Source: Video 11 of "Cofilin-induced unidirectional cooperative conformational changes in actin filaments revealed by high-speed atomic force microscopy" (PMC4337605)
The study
The authors use high-speed atomic force microscopy (HS-AFM) to watch purified actin filaments in buffer, without cells, and ask how binding of cofilin, an actin-binding and severing protein, affects filament structure and integrity.

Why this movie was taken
It compares filaments without cofilin and at low cofilin concentrations. Rabbit skeletal muscle actin filaments lie on a positively charged lipid bilayer on mica, in F buffer (pH 6.8) with 1 mM ATP; the cofilin is human cofilin 1 without His-tag. Nothing is fluorescent: colour shows height, brighter being taller (Z-scale 0–12 nm). Four separate recordings are joined one after another: no cofilin, 10 nM cofilin (two recordings), then 40 nM cofilin; the caption says each condition is announced by a label before it begins. So jumps in the scene between recordings are edits. Images are 2 s apart, except 4 s apart at 40 nM; playback is 5 frames/s. Coloured arrowheads, where present, were added by the authors. The related figure has a 25 nm scale bar; whether it appears in the movie is not stated.

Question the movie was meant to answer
Do actin filaments stay intact or break over time, without cofilin and at each low concentration, and if they break, where?

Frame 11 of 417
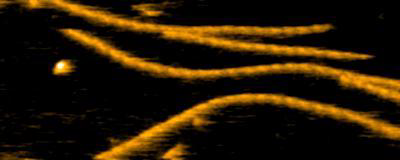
Actin filaments are two-stranded helical polymers of actin subunits, here lying on a positively charged lipid bilayer that holds their negatively charged surface through electrostatic attraction. In other work, subunits hydrolyse ATP after they join the filament and then release phosphate, and the resulting ADP-actin is what cofilin prefers. Cofilin binds cooperatively in clusters, tightens the helical twist, and tends to promote severing at or near the boundary between decorated and bare actin. The experiment asks whether filaments stay whole without cofilin, and where they break when a little is added. Contrast is height, so a cofilin cluster should appear as a taller stretch.

This opening recording should be the cofilin-free control, and the filaments look intact. Several long polymers run unbroken across the field, with fairly even height and no taller segments that would suggest decoration. They bend smoothly, without sharp kinks, as expected of a semi-flexible polymer. Some lie side by side and then separate, and three free ends are visible, though their polarity cannot be read. The helical crossovers are not clearly resolved here. The tall, isolated particle beside one filament end is probably an aggregate or contaminant rather than part of a filament. One frame cannot show stability, so these continuous filaments are the baseline for detecting gaps.

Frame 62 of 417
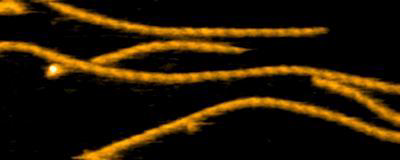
Without cofilin, the filaments stay whole over these roughly 100 s (51 images): no gap opens inside any of them, and no taller stretches appear. They are not fixed in place, though. The bilayer probably holds them through many weak, reversible contacts, so thermal motion and perhaps scanning-tip forces let them slide and bend.

The shorter filament has moved away from the upper one, exposing its other end, and later swings toward the filament below, keeping nearly the same length once both ends are visible. Its earlier overlap makes its original length uncertain. The middle filament's free end holds roughly steady, then by this frame the polymer runs out of view past that spot. That exceeds the field's overall drift, so it probably slid lengthwise, although end-to-end annealing or subunit addition cannot be excluded.

Regular beading now shows along the filaments, probably the crossovers of the two-stranded helix, about 36 nm apart in bare actin. This gives a structural baseline for cofilin's effect on twist.

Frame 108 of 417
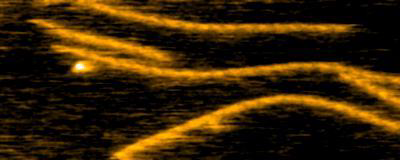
The filaments still show no internal gap or taller stretch over another roughly 90 s, so bare actin is holding together while it moves on the bilayer. The short filament shows this best. It stays near the middle filament through the first half, then within about 12 s slides lengthwise by roughly 40% of its own length, against the field drift, and comes to lie nearly parallel to that neighbour. Its length changes little until the last image, when its far end is slightly drawn back, so the slide is transport of an intact polymer, probably by thermal motion or tip pushing along weak contacts, not growth at one end and loss at the other.

The middle filament's free end is back in view only about 4 s after the last note and then keeps its place beside the tall particle. The earlier extension was therefore temporary, which weakens stable annealing or subunit addition. Back-and-forth sliding or a brief end-on contact fits better, though a break there was not sampled closely enough to exclude. The beading, clear through much of this interval, is lost now because of scan noise, so its loss says nothing about twist.

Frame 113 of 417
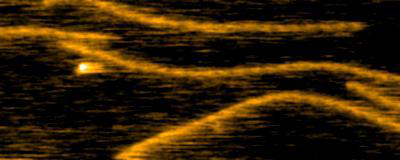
Without cofilin, no filament opens an internal gap over these roughly 10 s, but the short one probably loses actin from one end before it moves. Over the first 4 s its far end draws back by about a quarter of its length while its near end stays beside the tall particle, and the shorter length holds in two successive images, so scan distortion alone is an unlikely cause. Loss of a small terminal piece, or lifting of that end off the bilayer, would fit. It shows that an end can shorten here without cofilin.

The short filament then shifts lengthwise by a large fraction of its length between two images, so that it now reaches the edge of the field. Its trailing end retreats by about as much as its leading side must have advanced, as expected if the polymer slid once enough weak contacts let go. With its far end no longer visible, annealing to another filament cannot be ruled out.

At the middle filament's other side, what resembled a branch proves to be a separate filament. Its free end moves clear while the middle filament continues unbroken past it, so the new space is lost side contact, not severing.

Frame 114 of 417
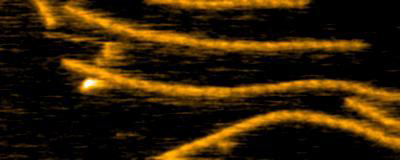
Without cofilin, the short filament has probably lost much of its hold on the bilayer within this single 2 s interval, while its neighbours stay whole. Its long stretch beside the middle filament's free end is gone. Only a small, upright piece and a faint streak remain near where it lay. A filament swinging or lifting while the tip scans line by line would be recorded in such scraps, so I favour movement or partial detachment. A break or a small leftover fragment cannot be excluded until the next images.

The middle filament keeps its free end beside the tall particle, and its shaft, like the upper and lower ones, is continuous and free of taller stretches. The whole field has shifted together, bringing another filament into view beyond the upper one and exposing more of a filament end already visible at that edge. These are therefore not new growth or severing products. The bare-actin baseline still shows no clear internal break.

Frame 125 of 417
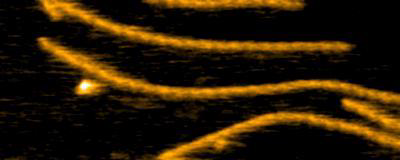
Bare actin still shows no internal break, and over these roughly 22 s the main change is in how the filaments lie on the bilayer. The short filament leaves only a streak beside the middle filament's free end before vanishing, and the upright scrap does not persist. That fits detachment or exit from view better than a stable severed fragment.

Within about 4 s of that streak, the middle filament's end extends well past the tall particle, pulls partly back, then swings toward the upper filament, curving more steeply. The particle barely moves, so this is not field drift. Lengthwise sliding is likely, perhaps as contacts near the end were released, but annealing of a piece of the short filament is possible because the other end is out of view.

The upper filament slides too: one end retreats while the other advances into contact with the neighbouring filament's end, as expected of an intact polymer.

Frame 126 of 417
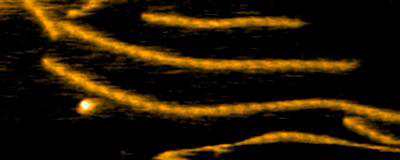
Bare actin shows no new break in this 2 s step. The filaments and the tall particle have moved together, so this is mainly a shift of the imaged area, not polymer sliding. The middle filament keeps its length, its curve and its free end beyond the particle, so the extension seen earlier has held for now.

The shift shows the topmost filament more fully, as a short polymer with both ends in view, and brings in another filament end beyond the upper filament. Neither should be counted as a severing product. The upper filament's end still meets its neighbour close to that neighbour's own end. This is probably contact between separate filaments, since no branching protein is listed as being present.

The lower filament looks thinner and flatter, most likely because the shift continued during the line-by-line scan and compressed that part of the image. Loss of a strand or of subunits is unlikely, because the filament remains continuous.

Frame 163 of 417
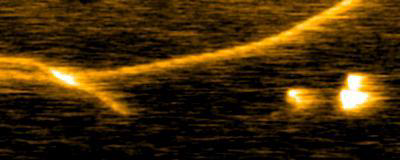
With 10 nM cofilin now present, one actin filament is being lost from an end that draws back through the view. This is a new recording with different filaments. Two run side by side, meet at a tall contact and diverge, and both arms run out of view unbroken for about the first 36 s. The lower arm's end then enters the field and steps back along the arm's own track in each of the last images, by about 80% of a field-crossing arm's outer half within 6 s. No gap opens and no detached outer piece is seen, so this looks like shortening from an end rather than a cut near the contact, although the filament may have been severed earlier beyond the view.

If the beads seen later in this recording are 36 nm half helices, the retreat is roughly 30 nm per second, about ten subunits per second. Pointed ends alone lose about 0.2 subunits per second when bare and up to about 4 with saturating ADF, a cofilin relative (PMC5505869). Release of short terminal pieces, fast loss from a barbed end, or lengthwise sliding therefore remain possible.

No taller stretch marks the retreating end, so any cofilin there was probably too sparse to resolve. The contact was tall from the first view, most likely because the filaments overlap.

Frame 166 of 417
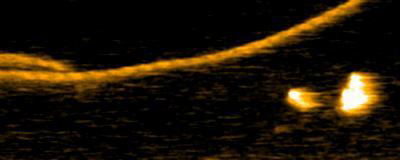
The crossing filament loses its remaining stretch beyond the contact over these 6 s, while its partner stays whole. Its end draws in further over the first 2 s, then the rest of the arm disappears in the next 2 s step, continuing the same retreat. The filament now ends where it meets the continuous partner, with only a faint trace left at the arm's former base.

The tall contact disappears in the same step as the arm. That supports one filament lying across the other, since cofilin would have to detach abruptly to cause the same change, though this cannot be excluded.

The end may have lost subunits or short pieces, slid back along the filament's axis or lifted off the bilayer. No detached piece or gap is visible to settle this. Poor tip tracking alone is less likely, because the partner is now traced clearly.

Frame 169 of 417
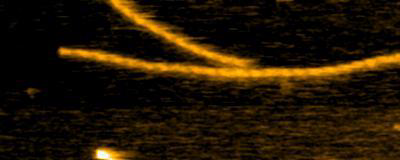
At 10 nM cofilin, neither filament opens an internal gap over these 6 s. The crossing filament's end draws back a little further from the faint trace at the former arm's base in the first 2 s, then nearly holds its distance from it. Its shaft meanwhile swings outward, away from its partner, as expected if it is held mainly by weak bilayer contacts. That mobility keeps sliding possible as a cause of the recent arm loss, though it does not show it, and the imaged area is also shifting during the scan.

The faint trace stays with the partner's side rather than following the crossing filament's end. It may be a small actin remnant or other adsorbed material.

The partner's free end is newly exposed as the view shifts, while its previously visible length remains. It is therefore not evidence of fresh severing, although an earlier break out of view is possible. No taller stretch marks bound cofilin.

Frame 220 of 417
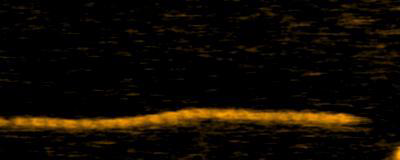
At 10 nM cofilin, actin is lost from an end of the partner filament while its shaft stays put. Its exposed end retreats by about two and a half helical beads, roughly 95 nm, over some 44 s and then stops. The beads along the shaft, probably half helices of about 36 nm, keep their places beside the faint side trace throughout, so the filament did not slide. Subunits or short pieces left the end, at about one subunit per second on average.

The authors' arrowheads first mark this stalled end, then a site far along the shaft. In their companion movies this kind of mark flags cofilin clusters. If so, a cluster at the tip may have halted the loss, but that is a guess, and the regular beads elsewhere suggest largely bare actin.

The crossing filament swings away and leaves view within about 34 s, by withdrawal or detachment. By the current frame the view has shifted along the same partner, identified by its side trace, and its far end is in view. It now stops short of an adsorbed particle that it had earlier run well past, so actin was also lost at that side, by severing or shortening out of view.

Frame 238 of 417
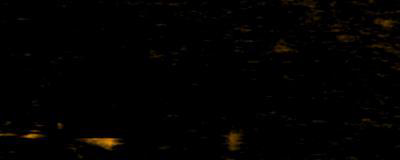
At 10 nM cofilin, this actin filament shortens rapidly from its far end while its near end and shaft stay still. The far end passes back over the site the authors had marked, without a clear pause, and then over the faint side trace, covering roughly 600 nm in about 34 s if each bead is a 36 nm half helix. The remaining beads do not move with it, so sliding cannot explain the loss. The average, about six subunits per second, could come from steady subunit release, short terminal pieces breaking off, or both. Once both ends are in view, the filament loses more than half its length in about 18 s.

The near end behaves differently. A faint short piece lies just beyond it at the field's edge, then disappears as the view shifts. The end itself sits almost where it had stalled before, so the small space there is not a new break in this filament. Such unequal loss would fit different end polarities, or a protected near end, but polarity cannot be read.

The last scraps end abruptly along scan lines, so the short remnant probably moved or detached during imaging. The side trace outlasts the filament, suggesting separately adsorbed material. No taller cofilin cluster marks either end.

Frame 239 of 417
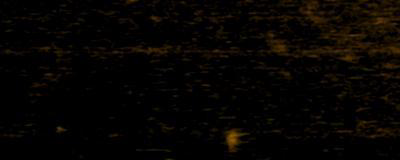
At 10 nM cofilin, the last recognisable pieces of the short actin remnant leave the imaged surface within this 2 s step. The patch beside the filament's former path and a small nearby particle stay almost where they were, so drift of the whole field cannot explain the loss. The remnant probably detached into the buffer or moved past the nearby edge of view. Its abrupt cut-offs along scan lines in the previous image already suggested that it was loosely held.

As a filament shortens, it has fewer contacts with the bilayer, so a short piece should be easier to release. Losing the whole piece subunit by subunit in 2 s is less likely: the filament had been shortening by only about six subunits per second. Further fragmentation remains possible. A faint streak near the larger scrap's position is no stronger than the scan noise now across the field, so I do not count it as surviving actin. This disappearance therefore is not evidence of severing.

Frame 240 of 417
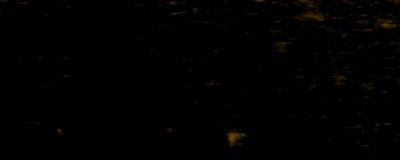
No actin filament returns to this part of the bilayer in this 2 s step, so the last remnant at 10 nM cofilin has stayed away rather than being briefly missed. The background noise has fallen sharply, yet the low patch and the small particle are still detected in almost the same places. An actin filament, normally about 7–9 nm tall, should stand well above them, so poor tip tracking is now a less likely reason for its absence. The image cannot show whether the remnant detached, slid out of view or broke up further.

The persistence of the patch strengthens the reading that it is separately adsorbed material, although a small actin or cofilin aggregate cannot be excluded. A faint new speck between the particle and the patch is too small and brief to call a fragment. No filament remains here to test for a break.

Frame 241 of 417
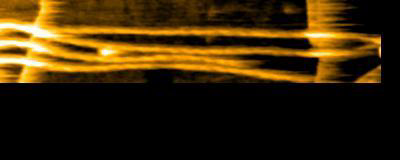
The actin filaments here belong to a new recording, so their appearance is neither regrowth nor return of the lost remnant. No condition label comes between the images, which suggests this is the second 10 nM cofilin recording.

Several filaments run nearly parallel, some so close that they merge and separate, and most of their lengths are continuous. Two broad structures cross them and are tallest where they meet, probably because filaments lie over one another; their trailing smear fits the tip landing late after a tall edge. Bilayer edges are an alternative.

One inner filament fades to a streaky end partway along the bundle. It may be a free end, but with no earlier view it cannot be called a severing product. A compact tall spot lies where two filaments converge: overlap, an adsorbed particle or a small cofilin cluster could all explain it. It is worth watching to see whether a break follows beside it.

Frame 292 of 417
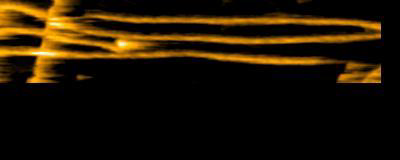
At 10 nM cofilin, two actin ends retreat over these roughly 100 s, and the upper filament probably breaks beside the remaining crossing. It leads into that crossing for most of the interval. Its stretch there first thins briefly about 86 s in, and from about 94 s it has a blunt end standing beside the crossing, with a gap that has widened slightly by the current frame. The filament's other end is out of view, so release from the crossing followed by a short slide cannot be excluded.

The transverse filament at the far side of the bundle still crosses the whole view for at least the first 34 s. Its end then withdraws past the upper, middle and lower filaments in turn, much farther than the field shifts. Each tall crossing disappears as the end passes, so this was a filament lying across others, and I drop the bilayer-edge alternative for it. Progressive loss of subunits or short pieces fits, but its other end is out of view, so lengthwise sliding remains possible.

The inner filament's streaky end also retreats, mostly in the second half, until it lies at or just beyond the tall spot. The spot persists, and the filament continuing past it has not broken there, so it could be a particle, an overlap or a cofilin cluster.

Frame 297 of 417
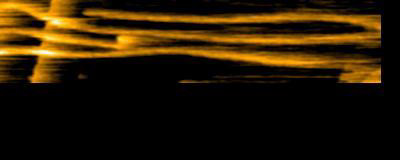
The upper filament's probable break beside the crossing persists at 10 nM cofilin, so it was not a brief loss of tip tracking. Its near stretch looks streaky in the first images, then a clear, blunt end stands apart from the crossing through the rest. The end barely moves, so rapid loss of actin from it is not visible.

On the near side, the arm from beyond the crossing now appears to lead into the middle filament, so which piece was the upper filament's partner is unclear. No taller cofilin cluster marks the new end. The crossing may have helped by restraining bending or twisting, but that is a guess.

The transverse filament's withdrawal has nearly stalled beside the lower filament. The lower filament broadens distally without a gap, probably through sideways motion or poorer tip tracking rather than decoration.

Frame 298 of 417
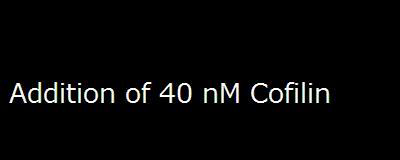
No actin is imaged at this moment: the label announces 40 nM cofilin, so the filaments' disappearance is an edit rather than disassembly. It also confirms that the preceding recording was the second at 10 nM, as I inferred. That recording ended with its bundle largely continuous, one probable break beside a crossing and two retreating ends, so breakage at 10 nM looked sparse, and no cofilin cluster could be identified with confidence.

Cofilin is now four times more concentrated. Because it binds cooperatively in other work, new clusters should start more often and grow faster, probably making taller stretches easier to see and creating more boundaries with bare actin where severing could occur. The test is whether gaps open beside such stretches, within them or in bare actin. Images will now be 4 s apart, so a break and the release of its fragment could fall between two of them.

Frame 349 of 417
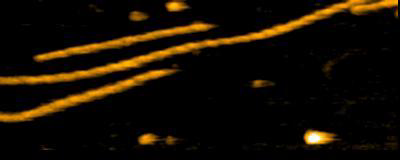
At 40 nM cofilin, the lower filament severs internally, the clearest break so far. It is whole about 68 s into this recording; in the next image, 4 s later, a narrow gap stands open with actin on both sides, exactly at the site the authors had marked in advance. A modestly taller stretch is visible on this filament well before the break, at the authors' paired marks, and is probably a cofilin cluster. The gap opens two to three helical beads away from it. In their companion movies, the paired kind of mark flags clusters and the kind at the gap flags severing in bare actin more than one half helix from a cluster. If that code holds here, this break was in bare actin between clusters, with a second cluster marked on the near piece.

Both new ends then draw apart. The near end recedes by about four beads over some 45 s and then holds, while its beads stay put relative to adsorbed particles, so actin was lost rather than slid. The far piece's end recedes, pauses, and the piece later leaves its place; a short stretch beside the middle filament may be its remainder.

The upper filament's distal end draws back first; later the whole filament slides in a single 4 s step at nearly constant length, when the near piece does not move. The middle filament shows no gap, so breakage is selective rather than general dissolution.

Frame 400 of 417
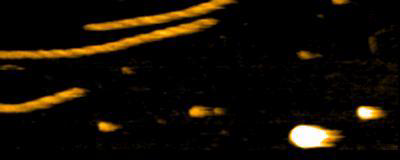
At 40 nM cofilin, the middle filament now severs too, so its earlier integrity reflected delay rather than resistance. It bends at the future break from about 80 s into this interval, stays continuous for nearly a minute more, and then opens a gap within a single 4 s step, about 136 s in, with actin on both sides. The gap forms at the site the authors mark with a distinct arrowhead.

Three taller stretches stand out along this filament just before the break, each at the authors' other marks, so cofilin clusters are probably resolved here. The break falls in a lower stretch roughly one helical bead from the nearest of them. In the companion movies this distinct mark means severing in the bare half helix immediately beside a cluster. That fits failure where overtwisted and bare actin meet, and the bend may show that the site was already softer.

The new near end holds for about 12 s, loses some three beads in the next 8 s and stalls again. Its remaining beads and the upper filament's near end stay put relative to adsorbed particles, so actin is lost rather than slid, probably partly as terminal pieces. The far piece moves off until only a short stretch shows at the field's edge. The lower filament also shortens after a long pause, fastest when a short piece lies briefly beside its end, which suggests breakage of terminal fragments.

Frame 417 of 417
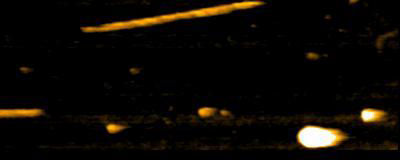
At 40 nM cofilin, the middle filament continues to withdraw after severing until it is lost from view, while the upper filament shows no internal gap. The middle filament's cut end goes back in jumps: it holds for 4 s, loses a long stretch in each of the next two images, pauses for about 8 s, then recedes again and is gone about 32 s in. During the first jump, short scraps and streaks appear between it and the lower filament and are absent in the next image. They may be a piece released and swept by the tip, so breakage of terminal fragments probably contributes, along with subunit loss; the shaft also straightens, and sliding is not excluded because the other end is unseen.

The lower filament's end retreats more slowly, with pauses, as its shaft swings flatter. The upper filament straightens while its near end stays almost in place relative to the adsorbed particles, so a shared slide cannot explain these losses. The faint speck near the vanished shaft was already there.

Across the recordings, bare actin moved without an internal break, 10 nM cofilin gave one probable break beside a crossing and fast loss from ends, and 40 nM gave two clear internal breaks, one in bare actin and one beside a probable cluster.

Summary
Actin filaments are two-stranded helical polymers, here held on a lipid bilayer by weak electrostatic contacts. In other work, cofilin binds cooperatively, tightens the helix and promotes severing near the boundaries of its clusters. Without cofilin, filaments bent, slid and changed neighbours over about 230 s (frames 11–126) with no internal break. One short filament lost about a quarter of its length at one end within seconds and then left the surface.

In the first 10 nM recording, no internal break was seen. A crossing filament drew back past its partner. The partner then lost about 95 nm from one end, stalled there, and later shortened from its other end by roughly 600 nm in about 34 s (from frame 220) while its helical beads stayed still. In the second (frames 241–297, about 112 s), most filaments stayed continuous, two ends retreated, and one filament probably broke beside a crossing by about 94 s (frame 288).

At 40 nM, the lower filament severed about 70 s into the recording (between frames 325 and 326) and the middle one about 230 s later (between frames 382 and 383). Both breaks appeared within one 4 s step, and actin was then lost from the new ends. The upper filament showed no internal gap.

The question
Largely answered, for few filaments. Bare actin did not break internally. At 10 nM the main change was loss from ends, with one probable break. At 40 nM two internal breaks were clear. This supports more breakage with more cofilin, but the recordings were separate and the viewing times unequal.

At 40 nM the breaks lay beside or between modestly taller stretches that coincide with the authors' cluster-type marks and are probably cofilin clusters. The taller stretches themselves did not break. The first break was two to three half helices from the nearest resolved cluster; the second was about one half helix away. By the mark code of the companion movies, these are a break in bare actin and a break in the bare half helix next to a cluster. So severing is not confined to the exact boundary, although an unresolved single cofilin at the first site cannot be excluded.

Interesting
1. At 10 nM one end of a filament stalled, where the authors put a cluster-type mark, while the other end lost about six subunits per second. A small cluster may protect one end, or the ends may simply differ in polarity. I am confident of the unequal loss, since the beads did not move, but not of its cause. Marking polarity and labelling cofilin would test this.

2. One filament probably broke beside a crossing at 10 nM. The crossing could restrain bending and twisting, so that cofilin-induced strain concentrates there. My confidence is low, because this is one event. Comparing break rates at many crossings and on free stretches, and on bilayers of different charge, would test it.

3. The middle filament was bent at its future break site for nearly a minute before the gap opened at 40 nM, beside a probable cluster. A mechanical mismatch between overtwisted and bare actin could soften the site, but tip force or ordinary bending could also bend it. My confidence is moderate. Measuring curvature and crossover spacing before many breaks, at several tip forces, would show whether bending predicts severing.

